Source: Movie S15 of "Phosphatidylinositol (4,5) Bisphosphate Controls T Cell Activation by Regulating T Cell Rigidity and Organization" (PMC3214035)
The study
The authors film primary mouse T cells (5C.C7 TCR transgenic, primed in vitro) meeting antigen-presenting cells (APCs; CH27 B cell lymphoma cells) loaded with 10 µM MCC agonist peptide. They alter the enzymes that make the membrane lipid PIP2 (PIP5K isoforms), or block PIP2, and test what this does to T cell activation.

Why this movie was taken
It is the example for T cells overexpressing one isoform, non-fluorescent PIP5K γ87, together with TCRζ-GFP, which reports where the T cell receptor is. Time-lapse epifluorescence at 37°C, one time point every 20 s. The caption describes a DIC image on top and, below it, a top-down maximum projection of GFP in rainbow false colour (blue low, red high). The first and last frames of this file show only a grey DIC-like image, so the GFP panel may be absent. No clock or scale bar is visible, and no label says which cell is which.

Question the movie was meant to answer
When a T cell with extra PIP5K γ87 meets an APC, how do the cells behave, and where is the T cell receptor over time?

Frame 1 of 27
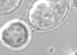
The T cell is probably still unengaged, sitting beside a possible target without a broad contact. The small, compact cell is most likely the T cell and the large granular neighbour a CH27 B lymphoma cell, judged by size alone since nothing is labelled. The smaller cell is nearly round with a smooth outline and no obvious leading edge or tail, so its cortex seems not to be polarised for crawling. Its border comes close to the larger cell, with a tiny dark spot in the gap that could be a fine protrusion or debris, but neither cell has flattened against the other.

In 5C.C7 T cells, the receptor recognises MCC peptide on the MHC class II molecule I-Ek. Recognition normally drives actin-based spreading over the APC within a minute or two, and TCRs gather at the interface, often at its centre. PIP2 serves both steps: PLCγ cleaves it into IP3 and DAG, which drive calcium and PKC/Ras signalling, while intact PIP2 links membrane to actin and tunes cortical rigidity. Extra PIP5K γ87 might therefore feed signalling or make the cortex too stiff to spread. Without the TCRζ-GFP panel, this frame shows cell shape and contact but not receptor position.

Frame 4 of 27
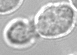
The presumed T cell has broken symmetry and is pushing a broad protrusion at the APC, the first sign here of active coupling. For about 40 s it stays rounded as the borders come together, its near side only becoming slightly angular. Then, within a single 20 s step, its rim opens on that side and a thin, ruffled sheet spans the gap to the larger cell, while the far side stays smooth and round.

Such speed and direction fit local actin assembly. In other T cells, TCR and integrin signals activate Vav and Rac, which drive Arp2/3 branching through WAVE, so early recognition of MCC–I-Ek is probable. Antigen-independent probing, or ruffling by the APC, could look similar.

If this cell carries extra PIP5K γ87, its cortex is not too stiff to protrude, though the contact is not yet a settled, flat interface. Receptor position and calcium remain unseen.

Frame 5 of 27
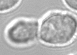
The presumed T cell has turned its ruffled protrusion into a broad, nearly straight interface with the APC, so a tight cell couple seems to have formed within about 20 s of the first sheet. The gap is gone, and the contact now spans about 70% of the round T cell's starting diameter. The APC border has flattened there as well, which suggests that the two membranes are pressed together and adhering. The APC also swings into line with the protrusion, moving by nearly a quarter of its own diameter while the T cell hardly shifts. The protrusion may have pulled it, but drift of a loosely attached cell would look the same.

The T cell stays elongated toward the APC, with a paler, less contrasted front and a rounded rear, so its cytoplasm has probably flowed into the protrusion behind the actin front. In other T cells, TCR signalling activates LFA-1, which grips ICAM-1 while branched actin spreads the edge, a likely mechanism here. This makes brief, random probing less likely, though shape alone cannot prove that MCC was recognised.

If this cell overexpresses PIP5K γ87, the extra enzyme has not prevented rapid coupling. Whether TCRs are gathering at the interface remains unseen.

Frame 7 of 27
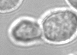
The T cell is consolidating the couple: its cell body appears to be following the protrusion forward, and the contact holds across both 20 s steps. In the first step, the sharp boundary between pale front and dense body disappears as the dark cell margin extends along the flank to the APC. In the second, the body becomes a more compact, blunt wedge and the interface tilts, with the T cell's front slightly convex rather than flat. The T cell's rear advances about twice as far as the APC's near border shifts, so the cell really shortens toward the contact, although a neighbour also drifts the same way in the second step.

Cortical actomyosin contraction at the rear and sides, pulling against integrin anchorage, probably drives this compaction, though T cell shape could also change as the couple rotates. The contact has not widened, so the evidence favours stable adhesion over continued spreading. If this is the PIP5K γ87 cell, its cortex can still remodel after coupling; whether TCRs have reached the interface remains unseen.

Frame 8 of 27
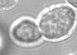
The T cell keeps its grip on the APC while the couple pivots. In this 20 s step the APC shifts back over the T cell's shoulder, and the interface swings from nearly upright to clearly oblique without a gap opening. An attachment that survives this turning supports real adhesion, probably LFA-1 on ICAM-1 anchored to cortical actin, though brief contacts can also hold this long.

The T cell is also rounding up. Its blunt wedge relaxes into a plumper body with a more even dark margin, narrowing only to a corner at one end of the interface. Cortical tension probably now outweighs outward actin pushing, and the contact is no wider than before. The rounding could partly reflect viewing the couple from a new angle as it rolls.

The APC looks more oval, and its internal granules change pattern, as expected if it is turning; neither shows an APC response. Receptor position remains unseen.

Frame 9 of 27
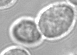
The couple has stopped swinging and settled: the T cell holds nearly the same oblique interface on the APC, and no gap opens over these 20 s. The T cell's pointed corner at one end of the contact has blunted, leaving an almost uniformly rounded body with a continuous dark margin. This extends the earlier rounding without another large turn of the couple, so changing view angle is now a weaker explanation. Cortical tension has probably pulled the last of the protrusion back into the body while integrins hold the contact. The interface is at most slightly longer, so renewed spreading is not convincing.

A small dark body stays in the T cell's cytoplasm on the side away from the APC, but it cannot be identified and says nothing about TCR or centrosome position.

Another cell has come close to the T cell's free flank, probably by drifting; the T cell sends no protrusion toward it and stays coupled to its first partner.

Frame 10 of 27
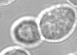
The T cell and APC now press together along a flatter interface, so the couple is still adjusting rather than fully settled as I suggested last time. Over these 20 s the APC's convex border straightens against the T cell, and the contact swings back toward upright without a gap. The T cell becomes slightly D-shaped: flat at the contact, rounded behind. Integrin adhesion with local cortical softening would flatten both membranes this way, though the APC also shifts slightly and the turn could expose the interface more nearly edge-on.

Inside the T cell, a pale rounded compartment, possibly the nucleus, now has a clear edge set back from the contact, with greyer cytoplasm between. In other T cells, the centrosome and organelles move into this space after TCR engagement; here a focus change could also sharpen the boundary. The small dark body remains on the far side. The APC's altered granule pattern fits rolling or focus change, not a demonstrated response.

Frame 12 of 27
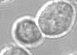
The T cell keeps its grip while the couple pivots again, so the contact behaves like a durable, flexible hinge rather than a spreading front. Over these 40 s the interface tilts progressively back toward oblique as the APC rides over the T cell's shoulder, yet no gap opens. The contact shortens by about a tenth, all within the first step, and the T cell extends no new sheet. Integrin adhesion probably holds the membranes together while cortical tension keeps both cells rounded; the APC, oval at first, becomes plumper by the second step, although rolling could also change its outline.

The T cell's pale compartment loses its sharp edge within the first 20 s, which weakens my earlier hint that organelles were moving into a space behind the contact. The small dark body on the far side is not distinct after the first step; a similar spot lies there at the second, but I cannot be sure it is the same one, so it gives no evidence of movement toward the APC.

A third cell now abuts the T cell's free flank, with an irregular, possibly ruffling edge of its own, but the T cell does not visibly turn toward it. TCR position is still unseen.

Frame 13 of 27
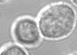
The T cell holds the same length of contact with the APC while the couple swings back toward upright. Over these 20 s the interface turns by roughly 10° and the APC moves down along the T cell's front, yet no gap opens. The T cell's corner at one end of the interface draws in and its dark margin becomes more even, so its outline is smoother beside the contact. The whole body is no rounder than before, and the seam between the cells is hardly broader, so neither spreading nor letting go is convincing.

This is about 160 s after coupling. In other T cells meeting B cells, a 1–3 min recognition phase is followed by stabilisation, when the T cell partly retracts and rounds up (PMC4549951). The earlier rounding and modestly shortened contact fit that sequence, with cortical tension shaping the cell while integrins probably keep the anchor. Extra PIP2 could add to that tension through ERM proteins, but shape alone cannot show it.

The third cell still presses on the T cell's free flank and may be helping to turn the couple. In the T cell, the small dark body on the side away from the APC is less distinct, so I cannot follow it reliably.

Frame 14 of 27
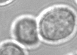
The T cell flattens against the APC and their contact lengthens by about 15%, so the couple regains what it had given up while it pivoted. Within 20 s its face becomes nearly straight, its body turns blunt and D-shaped, and the interface swings further toward upright. The seam dims midway along the contact without becoming thinner overall, so closer membrane apposition there is possible but not secure. Integrin adhesion against a soft, remodelling cortex probably allows this repeated loosening and flattening, though the third cell pressing on the T cell's flank may help push it into the APC.

The APC now shows a smooth curved boundary just inside the contact, possibly its nuclear envelope. Its whole margin also looks darker, so a focus change or rolling explains this better than a response to the T cell.

A dark body lies in the T cell's contact-side cytoplasm in both frames, but I cannot link it to the earlier far-side one, so it is not evidence of organelle movement toward the APC.

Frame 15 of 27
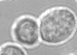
The T cell stays flat and tightly joined to the APC even as the third cell eases off its flank, opening a grey gap where their borders had pressed together. This weakens my suggestion that the neighbour was pushing it into the APC: adhesion within the couple, probably LFA-1 on ICAM-1, seems enough to hold the contact. The freed flank rounds out, as a cortex under tension would when a load is removed, although the T cell keeps an angular corner near one end of the interface.

The contact is about as long as before, but the T cell's dark margin fades along part of it and the seam stays dim, consistent with close apposition. The APC's border is straight there too.

The APC loses its smooth inner boundary and the T cell gains curved internal outlines within these 20 s, so focus change or rolling is likelier than organelle movement. TCR position remains unseen.

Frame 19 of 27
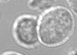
The T cell now seems to mould itself around the APC, changing from a flat contact to a shallow cup. In the first 20 s its angular corner fills out and its face flattens into a broad D-shape, which then holds. Over the last 40 s that face becomes gently concave, following the APC's convex border. At the latest time point, pale cytoplasm reaches the APC at both ends of the interface, with a faint irregular fringe at one end.

Renewed actin-driven spreading at the contact's rim could do this, with integrins holding the membranes together and a soft cortex yielding. That would weaken my earlier view that spreading had given way to rounding, and argue against a globally rigid cortex, about 280 s after coupling. However, the APC's rim also thins and brightens unevenly, so a focus change or partial overlap of the cells could exaggerate the cup.

Another granular cell approaches the APC without clearly joining it. TCR position remains unseen.

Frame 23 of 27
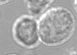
The T cell stays firmly coupled, but its cup around the APC does not last. Within the first 20 s the APC's convex border straightens against the T cell and the contact shortens by about a tenth. The couple then holds a nearly flat interface for another 60 s, about 15% shorter than at the cup's peak. Both cortices therefore probably yield to each other while integrins hold them. The seam dims and blurs, but the APC's free rim has also become thin and faint, so a focus change explains this better than closer apposition and leaves the cup's true depth uncertain.

Pale cytoplasm lingers as a small flap at one end of the contact before giving way to a smoother outline, so any rim spreading was local and brief. The T cell's dark margin is again continuous behind the interface, and its body keeps the same length and width, as expected if cortical tension balances adhesion.

By about 360 s after coupling, the contact has outlasted the initial spreading. A granular neighbour nears the notch between the partners without dislodging either. TCR position remains unseen.

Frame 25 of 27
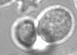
The T cell is still joined to the APC about 400 s after coupling, though part of the junction cannot be read in the last step. In the first 20 s its dark margin becomes clearly concave around the APC's convex border while both outlines sharpen and the contact keeps its length. This shallow cup, less deep than the earlier one, supports real moulding of a soft cortex rather than a focus artefact alone.

In the next 20 s a very bright, refractile body, probably a cell or debris drifting above the focal plane, lies over one end of the junction. Its glare hides that end, and its dark shadow covers the middle of the contact and both cells' cytoplasm beside it. Between glare and the opposite notch the two margins still meet with no clear gap, along a stretch shorter than the former contact. That could mean the body is wedging the partners apart at one end, but simple covering explains it as well, so loss of contact is not shown. The shading inside both cells is for the same reason not organelle movement.

The T cell's face looks straighter and the APC rounder where they can be seen. The granular neighbour has left the opposite notch. TCR position remains unseen.

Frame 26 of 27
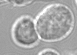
The T cell has a readable, broad junction with the APC about 420 s after coupling, so the narrow stretch visible in my last note was not the start of detachment. The refractile body has gone, and the end of the contact that it covered is closed: the T cell's flank meets the APC along an oblique interface, close to the length it had before the body arrived. The APC bulges gently into the T cell's shallowly concave face. The body most likely just hid part of the contact, although brief wedging that healed within 20 s is not excluded.

The interface is tilted by roughly 10° from where it was before the glare, so the couple has pivoted again without parting. The T cell shows no ruffle, so nothing points to new actin-driven spreading. The APC is slightly oval, and both cells' internal textures change, as rolling or refocusing would produce. The seam is now thin and bright, but the APC's sharper rim may overlie the T cell, so membrane spacing is uncertain.

If this is the PIP5K γ87 cell, its coupling is durable and its cortex remains deformable. TCR position is still unseen.

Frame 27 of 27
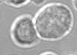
The T cell ends the movie still coupled to the APC, about 440 s after the first tight contact. Over this last 20 s the oblique junction keeps roughly its length and no gap opens, so nothing suggests that the passing refractile body weakened the adhesion. The APC becomes rounder, as cortical tension or rolling would cause, while the T cell's face stays shallowly concave around it. The T cell's dark margin now stops short of the APC at one end of the interface, leaving pale cytoplasm with a faint edge there. This could be a thin sheet at the contact's rim, but the APC lying partly over the T cell fits equally well.

If this is the PIP5K γ87 cell, extra enzyme is compatible with rapid coupling, a deformable cortex and adhesion lasting minutes, probably through integrins. The study's TCRζ-GFP cell without added PIP5K (Movie S12) also couples by a ruffled sheet, then rounds and stays attached, so this behaviour alone shows no clear gain or loss. One couple of each kind cannot measure an effect, and with no TCRζ-GFP signal visible, the receptor's position remains unanswered.

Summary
A T cell checks peptide–MHC on an APC. In other T cells, recognition drives branched actin against the partner, while integrins such as LFA-1 lock the membranes together. PIP2 feeds PLCγ signalling and ties membrane to cortex.

Here the presumed T cell, identified by its smaller size, was round and unengaged at 0 s. By 60 s it had pushed a thin ruffled sheet at the larger granular cell, and by 80 s the sheet had become a broad, tight interface as the APC swung into line with it. The body then followed the protrusion (by 120 s) and rounded up while the couple pivoted (140–160 s).

From then on the contact held but kept changing. It spanned about 70% of the T cell's starting diameter at first, about 60% at 200–240 s, and about 75% at 320–360 s, when the T cell was flattened and then cupped around the APC. It fell back to about 60% by 380–440 s and stayed near that to 520 s. At 480 s a refractile body hid part of the junction, which was intact 20 s later. Adhesion and cortical tension seem to balance, with both cortices yielding.

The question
This movie answers the question partly. For behaviour, the answer is fairly clear: the presumed PIP5K γ87 T cell protrudes within one 20 s step (frame 4), couples within the next (frame 5), and stays attached for about 440 s to the end (frame 27). Its contact survives pivoting (frames 8 and 12) and changes from shorter (frames 11–13) to flat and longer (frames 14–17), cupped (frames 18–19), flatter (frames 20–23) and shallowly concave (frames 24 and 27).

Comparison gives no simple effect of the enzyme. The TCRζ-GFP cell without added PIP5K (Movie S12) also couples by a ruffled sheet, rounds up, pivots and stays attached. In another γ87 movie (S7) two rounder T cells stick to an APC, and the one whose contact is easiest to see shows no obvious sheet. So the sheet seen here is not a constant feature of γ87 cells, and one couple cannot show how often it is lost.

For TCR position, this movie gives no answer, because no TCRζ-GFP signal appears in any frame. Cell identity and overexpression are also unconfirmed.

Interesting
First, the contact shortens, lengthens with cupping, then shortens again while the T cell stays attached. This could reflect a late pulse of actin assembly against cortical tension. I am fairly sure of the lengths but unsure of the cause, since rolling contributes and focus is poor at about 360–440 s. Three-dimensional imaging of F-actin and myosin, with and without γ87, would test it.

Second, the couple pivots and stays joined as neighbours press on it, as though held by a compact, flexible anchor. The control couple in Movie S12 pivots too, so this is probably a general property and not a γ87 effect. Integrin anchorage is a guess, although PIP5Kγ has been reported to regulate LFA-1 affinity for ICAM-1 (PMC4865508). Imaging talin or LFA-1, blocking LFA-1, or pulling couples apart with micropipettes could test it.

Third, when a third cell abuts its flank (about 220–260 s), the T cell sends it no visible protrusion. Established polarity could suppress a second response, but the neighbour may not be an APC. Another γ87 T cell (Movie S4) did go on to contact a second APC, so extra γ87 does not fix a cell to its first partner, and my confidence is low. Presenting a second, labelled APC with or without MCC while tracking the centrosome and calcium would distinguish these.

